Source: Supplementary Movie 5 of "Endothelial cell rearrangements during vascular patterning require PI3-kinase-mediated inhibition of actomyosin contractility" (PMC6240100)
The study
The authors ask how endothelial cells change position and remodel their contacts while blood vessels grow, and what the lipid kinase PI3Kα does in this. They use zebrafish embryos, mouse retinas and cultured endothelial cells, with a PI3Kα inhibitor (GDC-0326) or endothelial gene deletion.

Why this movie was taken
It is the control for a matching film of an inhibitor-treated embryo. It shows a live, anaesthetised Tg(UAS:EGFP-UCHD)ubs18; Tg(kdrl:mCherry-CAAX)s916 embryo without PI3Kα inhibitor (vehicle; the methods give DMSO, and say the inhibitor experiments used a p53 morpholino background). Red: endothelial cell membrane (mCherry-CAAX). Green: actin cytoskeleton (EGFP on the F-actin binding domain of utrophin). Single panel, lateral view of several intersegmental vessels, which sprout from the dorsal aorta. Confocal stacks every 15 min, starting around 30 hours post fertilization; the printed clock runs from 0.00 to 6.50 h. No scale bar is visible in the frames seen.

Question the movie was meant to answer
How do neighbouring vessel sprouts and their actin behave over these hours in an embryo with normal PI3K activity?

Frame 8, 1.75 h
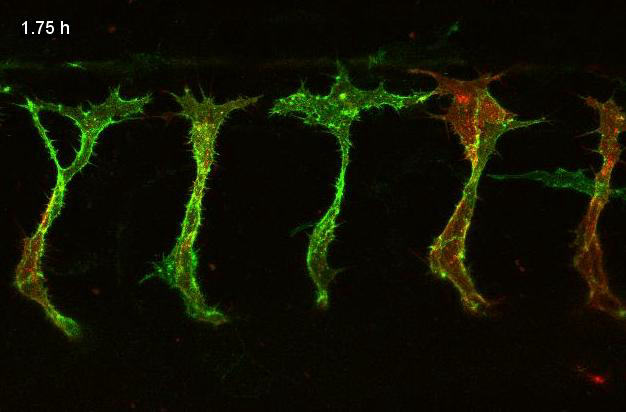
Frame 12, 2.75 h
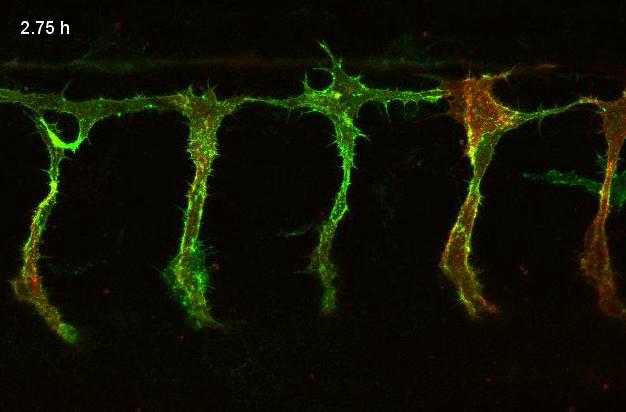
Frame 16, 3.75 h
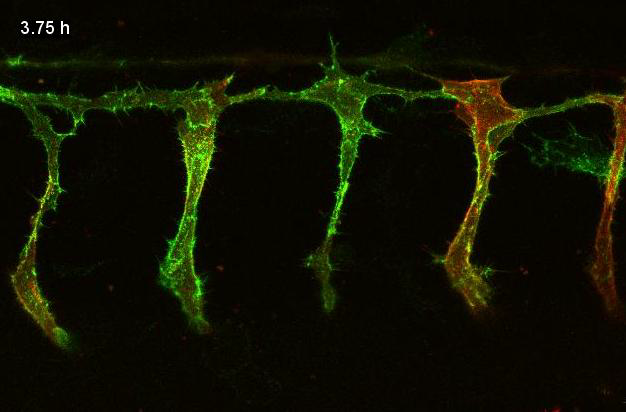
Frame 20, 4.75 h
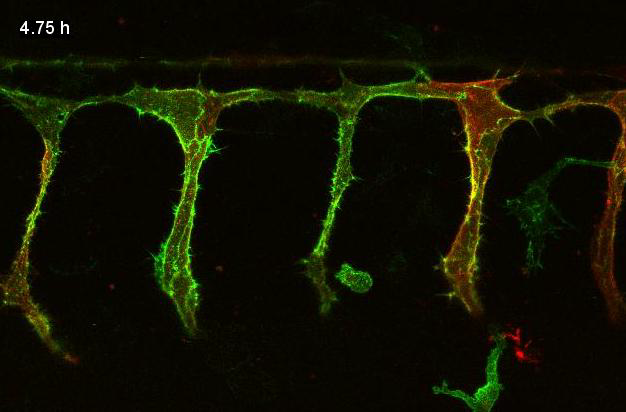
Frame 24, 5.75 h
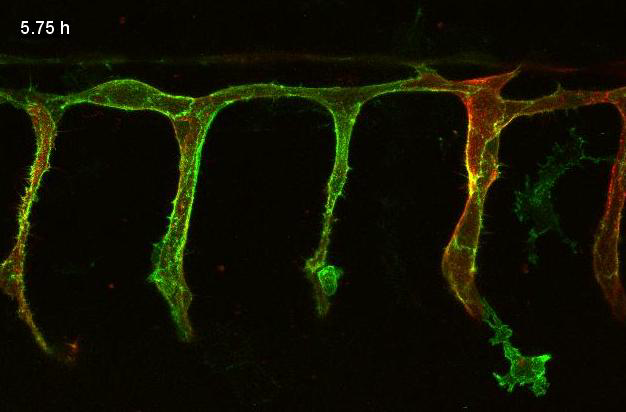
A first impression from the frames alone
Two facing actin caps in the second sprout may be a third division rather than only junction sliding. Seen: the stalk is spiky at 3.50 h, smoother at 3.75 h and nearly free of filopodia at 4.00 h. At 4.00 h two curved actin borders face each other across a stretch with mCherry membrane. By 4.25 h that stretch is a compact actin-dense knot and filopodia have returned, and by 4.50 h long parallel lines run down the stalk. Smoothing, separation at one site and renewed filopodia within about 30 to 45 min resemble the sequence in the forked sprout at 1.25 to 1.75 h, which the notes read as division. The notes explain this episode only as elongating junctions. Inference: a cell may divide along the stalk, and the new daughter border then lengthens, so division would start the side-by-side rearrangement. Against it, the cell does not swell or become actin-dense all over.

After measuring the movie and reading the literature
Vessel sprout: closing cell borders, probably not division
In one growing zebrafish vessel, two facing actin-rich lines that looked like a dividing cell are better explained as two borders between existing cells moving toward each other until they meet, as is already known for these vessels.

As intersegmental vessels mature, endothelial cells stacked end to end slide past one another, so a tube one cell wide becomes a tube of paired cells. The first reader asked whether one such episode, in the second of five sprouts, begins with a cell division. The needed test, counting nuclei, cannot be done: none are labelled and frames are 15 min apart.

The description is accurate. Between 3.50 and 4.00 h the stalk loses most of its spikes (roughness 1.39 to 0.42) while sprouts 1 and 4 in the same frames do not, so it is not a focus change. At 4.00 h two actin lines face each other across a stretch dim in green but not in red. At 4.25 h there is an actin-rich knot and spikes return; by 4.50 h long lines run down the stalk.

The division reading is not supported. The lines are not new at 4.00 h. The upper one is clear from 3.50 h, and a lower band climbs from 184 to 144 px between 3.00 and 4.25 h; an automatic track of it beats randomly shifted profiles, also when only frames before 4.00 h are used (p=0.010). In two presumed divisions in this film, sprout 1 narrows to 6.3 px and sprout 3 near-saturates; sprout 2 keeps at least 14 px and shows no comparable brightening. In the inhibitor film, one vessel shows two facing bands that approach and meet with no visible furrow, and a knot at a standing border.

Some results go the other way. A green/red difference across the lower line, which I first took as proof of two cells, is no larger there than at many other positions, so I dropped it. At 3.75 h the stalk is 13% larger and 18% greener. The upper line is weak before 3.50 h, and the gap barely shrinks in the last interval. I put division at this site at about 15%. That the lines are junctions, and what moves them, is inference.

The source paper prints the 240 min frame without comment, measures junction gaps in fixed vessels, and finds junction length and gaps unchanged by cell-cycle blockers, so division is not generally needed for pairing. Junction rings converging to close gaps are described in PMC6119192; divisions with this actin reporter in PMC4610218, where tip filopodia barely change. Either reading is ordinary. Slightly open is whether sprouts go quiet just before borders meet: 2 of 2 closures looked at, but similar quiet spells occur without one.

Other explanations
1. Cell division at this site, about 15%. For: two-frame smoothing, frame-16 broadening and brightening, later knot at one site. Against: no reversible rounding, no neck (0 of 4 frames, 15-18), lines older than the supposed cytokinesis, dim stretch rather than actin accumulation between the lines. Published tip, unlumenised and unicellular stalk divisions show rounding, symmetric furrow, thin bridge and actin at the plane (PMC4610218). A furrow could fall between frames 15 min apart; not excluded.
2. A division elsewhere in the sprout, with gap closure separate, about 3%. For: lower stalk also smooth at frame 17. Against: no neck or bright cell seen there.
3. Projection of near and far walls or focus making the lines, about 2%. Against: lines last several frames, neighbours stay spiky. Overlap could still distort their spacing.

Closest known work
Nearest: PMC6119192 (opened at passages). Same: isolated junction rings separated by gaps elongate until interconnected, making a multicellular vessel; EGFP-UCHD used; actin-rich lamellipodia at junction poles. Differs: mainly DLAV, junction markers, fast imaging; passages read mention no filopodial pause.
PMC4610218 (opened). Same reporter and vessels; tip and stalk divisions with rounding, blebs, furrow, bridge, then expanding de novo junction, none of the first four seen here. It says filopodial dynamics at the tip-cell front were not markedly changed in division, which weakens smoothing as a sign of mitosis. It also covers most of the division reading.
PMC8380458 (opened at passages): intersegmental vessels become multicellular by junction rearrangement along the axis, and most four-cell vessels come from two cells dividing once. Same process; focus on rasip1.
Left as new: only the timing of a smooth phase just before borders meet, 1 event here and 1 in Movie 6.

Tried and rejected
Focus, drift and repeated frames as cause. Green/red ratio as a cell-identity label: first looked supportive, failed the all-positions control, dropped. Stub counting: did not drop at the sprout 3 rounding, so roughness was used (sprout 3 falls 1.75 to 0.80 over frames 1-3; sprout 1 0.76 to 0.34 over frames 5-6). Mean green in a large box separated the cases poorly; local neck width and near-saturation did better. Nuclei could not be counted; a dark oval in the gap at frame 17 could be nucleus or lumen.

